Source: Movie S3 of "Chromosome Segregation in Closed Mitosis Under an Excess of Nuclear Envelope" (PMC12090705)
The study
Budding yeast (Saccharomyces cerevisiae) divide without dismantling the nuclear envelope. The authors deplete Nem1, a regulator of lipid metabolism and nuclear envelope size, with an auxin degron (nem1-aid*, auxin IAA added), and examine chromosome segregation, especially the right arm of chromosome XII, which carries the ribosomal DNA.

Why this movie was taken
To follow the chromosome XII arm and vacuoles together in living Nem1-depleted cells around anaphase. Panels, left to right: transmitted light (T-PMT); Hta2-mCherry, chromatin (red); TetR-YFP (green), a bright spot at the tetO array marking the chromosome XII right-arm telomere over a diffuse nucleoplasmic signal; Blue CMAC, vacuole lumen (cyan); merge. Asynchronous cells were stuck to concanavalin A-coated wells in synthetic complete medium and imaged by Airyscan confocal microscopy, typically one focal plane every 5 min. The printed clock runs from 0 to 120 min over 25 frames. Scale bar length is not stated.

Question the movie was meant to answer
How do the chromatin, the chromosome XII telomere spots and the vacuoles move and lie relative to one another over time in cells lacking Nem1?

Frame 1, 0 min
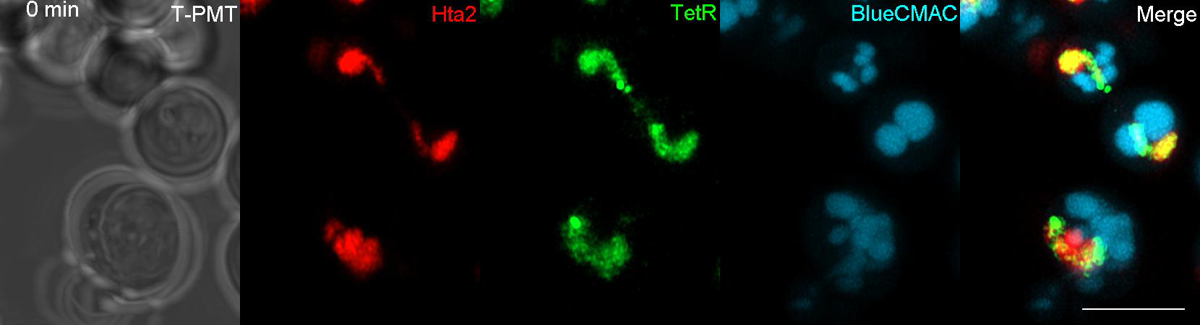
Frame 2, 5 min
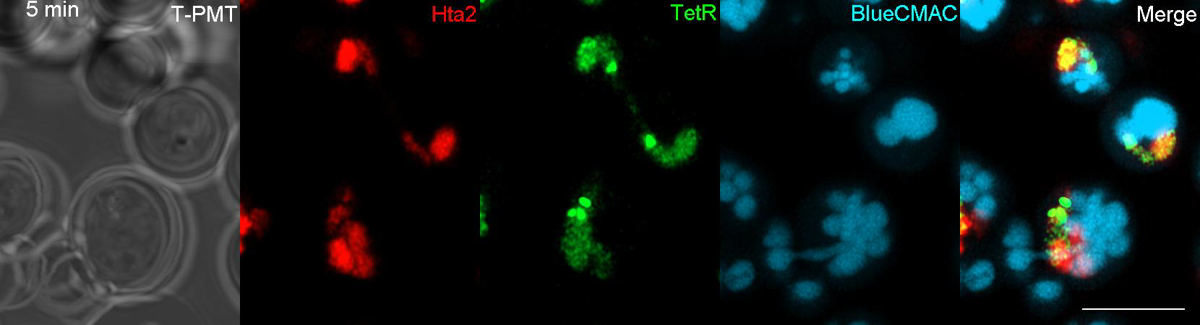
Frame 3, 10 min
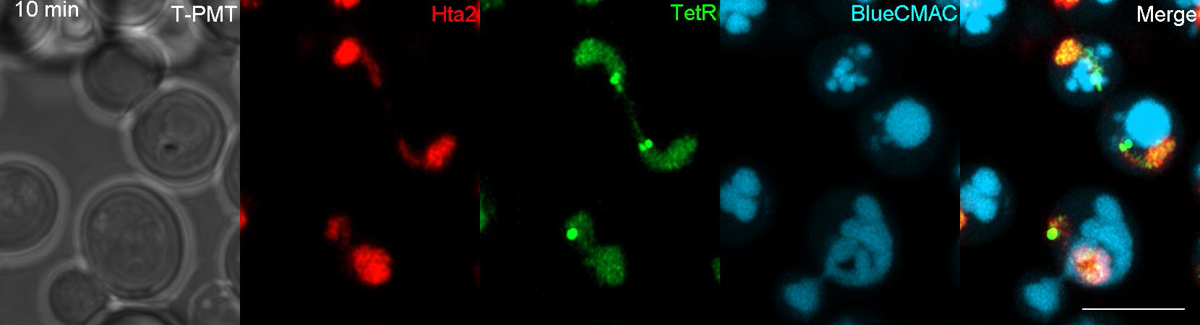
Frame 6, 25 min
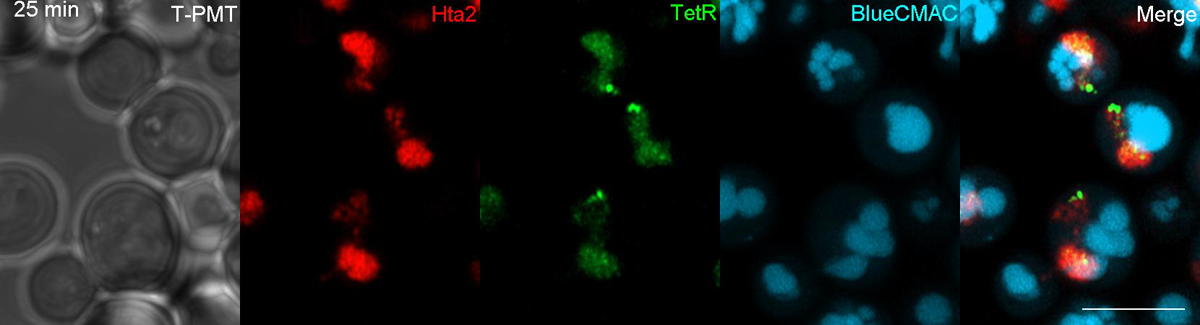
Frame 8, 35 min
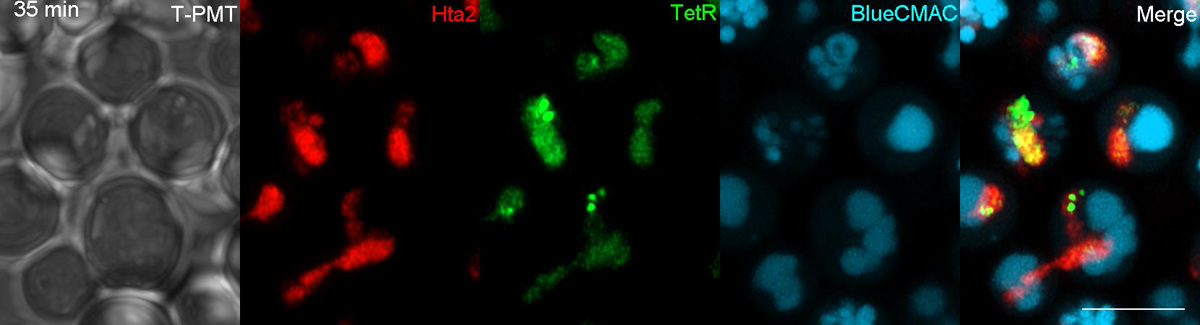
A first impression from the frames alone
Chromosome XII telomeres lie on a hollow, dim lobe and move to the pole opposite the bud while the bulk waits at the neck. Seen: the telomere-tipped lobe is beside the bulk at 10-15 min and lies at the far side of the mother at 20-35 min. The Hta2 outline is ring-like at 20 min, and the hollow has only cytoplasmic CMAC, so no vacuole fills it. Other Nem1-depleted cells form rDNA-bearing protrusions. Inference: expanded envelope and nucleolus hold the arm away from the division axis before anaphase, so some of its lag may be positional. One cell and one plane; rotation of the nucleus is possible.

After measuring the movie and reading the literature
Known chromosome XII bulge drifts away from bud
In one Nem1-depleted yeast cell the end of chromosome XII sits on a faint side lobe of the nucleus that drifts from the bud-facing half to the rear side of the mother before division, an event the authors already describe as a growing chromosome XII bulge lying across the division axis.

Four tests the claim needs cannot be run: Net1 in this cell, a z-stack, a movie with Nem1, and protrusion angle against segregation time in many cells. One test came out against it: the 'hollow' is not above noise.

In the one cell of Movie S3 filmed before anaphase, most chromatin lies in the bud-side half of the mother (0.49-0.76 radius towards the bud). A second lobe, at least three to four times dimmer in Hta2, carries the chromosome XII telomere spots. TetR nucleoplasm is in the lobe, and at 15-30 min its CMAC level equals cytoplasm, so no vacuole fills it.

The Hta2 ring at 20 min is a small low-threshold hole in one frame. A simulated filled lobe with the measured graininess makes a 15-pixel hole in 13-40% of trials, and frames 10, 15, 30 and 35 min show none. The move is real in the image plane but milder than stated. Relative to the bud direction the lobe centroid goes 54, 65, 74, 87, 113 degrees from 10 to 30 min; the spot jumps from 59 to 112 on it. It ends at the rear flank, not the opposite pole, the spot was already lateral at 5 min, and 35 min is anaphase. Rotation in depth remains possible.

In Movies S1 and S2, both Nem1-depleted, 2 of 2 cells have a Net1-bearing protrusion on the side away from the bud; 0 of 2 change sides. Their direction about the bulk wanders by 38 and 31 degrees, against 50 here. So this is best read as the ordinary rDNA/chromosome XII protrusion of this strain, with rDNA in this lobe inferred.

The authors report this cell. Fig S6 says its protrusion grew at 15-30 min, made the nucleus bilobed, lay perpendicular to anaphase at 35 min and was reabsorbed into the lagging sisters. Fig S7 plots protrusion axis, Fig S3 protrusions and lag, Fig 2 loops and telomere position, with and without auxin. About half of Nem1-containing early anaphases in Fig S7 also have a protrusion, and PMC5365125 finds TelXIIR in the faint tail left in the mother in Cdc20-depleted cells with Nem1, so rearward placement need not depend on excess envelope. PMC9375157 shows hairpin-like rDNA loops in Nem1-depleted extensions.

Left as new is a change of protrusion side in 1 of 3 cells, unexplained and possibly a projection effect. That an off-axis arm lags because of its position is untested here and in the paper, which proposes slack bridge tension or vacuole anchoring. Imaging Net1, spindle and telomere in 3D each minute, with and without auxin, would decide it: no correlation of angle with recoil time would refute it.

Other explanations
1. Rotation of the nucleus or cell in z, or focus, contributes to the movement: about 45%. For: one plane, 5-min steps, non-monotonic angle, neighbours landing. Against: bulk stays bud-side, fitted radius 45-50 px in frames 2-9, gradual lobe drift. Cannot be excluded without z-stacks. Does not remove the lobe.
2. The telomere jump is movement of the spot on a slowly drifting lobe: about 50%. For: the lobe centroid moves only 9 deg when the spot moves 53; PMC9375157 reports that tetO:1061 moves rapidly and extensively. Against: the lobe itself also ends at 113 deg.
3. Vacuole fills or carves the lobe: about 12%. For: the paper's vacuole shaping; cyan rim in frames 3 and 8. Against: cyan equal to cytoplasm in frames 4-7. An indirect push from the vacuole mass on the other flank stays open.
4. Normal chromosome XII polarity contributes to orientation: about 50%. For: TelXIIR stays in the mother in Cdc20-depleted, Nem1-containing cells, and about half of NEM1 type-a anaphases have a protrusion (Fig S7). Against: nem1-aid + IAA raises this to over 90%.
5. Ring is a noise gap in a dim lobe: about 60%. For: null simulation, one frame. Against: Net1-positive loop of similar look in S2.

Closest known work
PMC12090705 (opened, source; nearest): same cell and event. Left as new: only the change of protrusion angle with time, in 1 cell.
PMC9375157 (opened, passages): Nem1-depleted nuclei with rDNA-containing extensions and closed hairpin-like loops; arrested bilobed nuclei with vacuole under the loop; mobile telomere tag. Differs: mostly arrested cells; no vacuole in the lobe here.
PMC5365125 (opened, passages): TelXIIR at the faint histone tail left in the mother while bulk chromatin goes to the bud. Differs: Nem1 present, Cdc20-depletion arrest.
PMC10298490 (opened, passages; review): nem1/spo7/pah1 flares at the nucleolus.
Campbell et al. 2006: known only as cited; not opened.

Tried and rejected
Stage drift: removed by the mother-outline fit. Hollow lobe: I first took the 20-min ring as above noise from 0/119 bright masses; a noise null on the lobe itself does not support that, so it is withdrawn. A 55-60 deg swing of the lobe in one step: withdrawn; that is the telomere spot, and the lobe centroid drifts gradually. 'Opposite pole': rejected, 112-115 deg. Vacuole in the lobe: rejected for frames 4-7. Automatic cell segmentation merged cell and vacuole and was replaced by circle fits. Lobe masks in frames 9-10 include bulk/bridge and are not used. Cannot be run: Net1 in this cell, 3D, Nem1-containing movies, angle against timing.

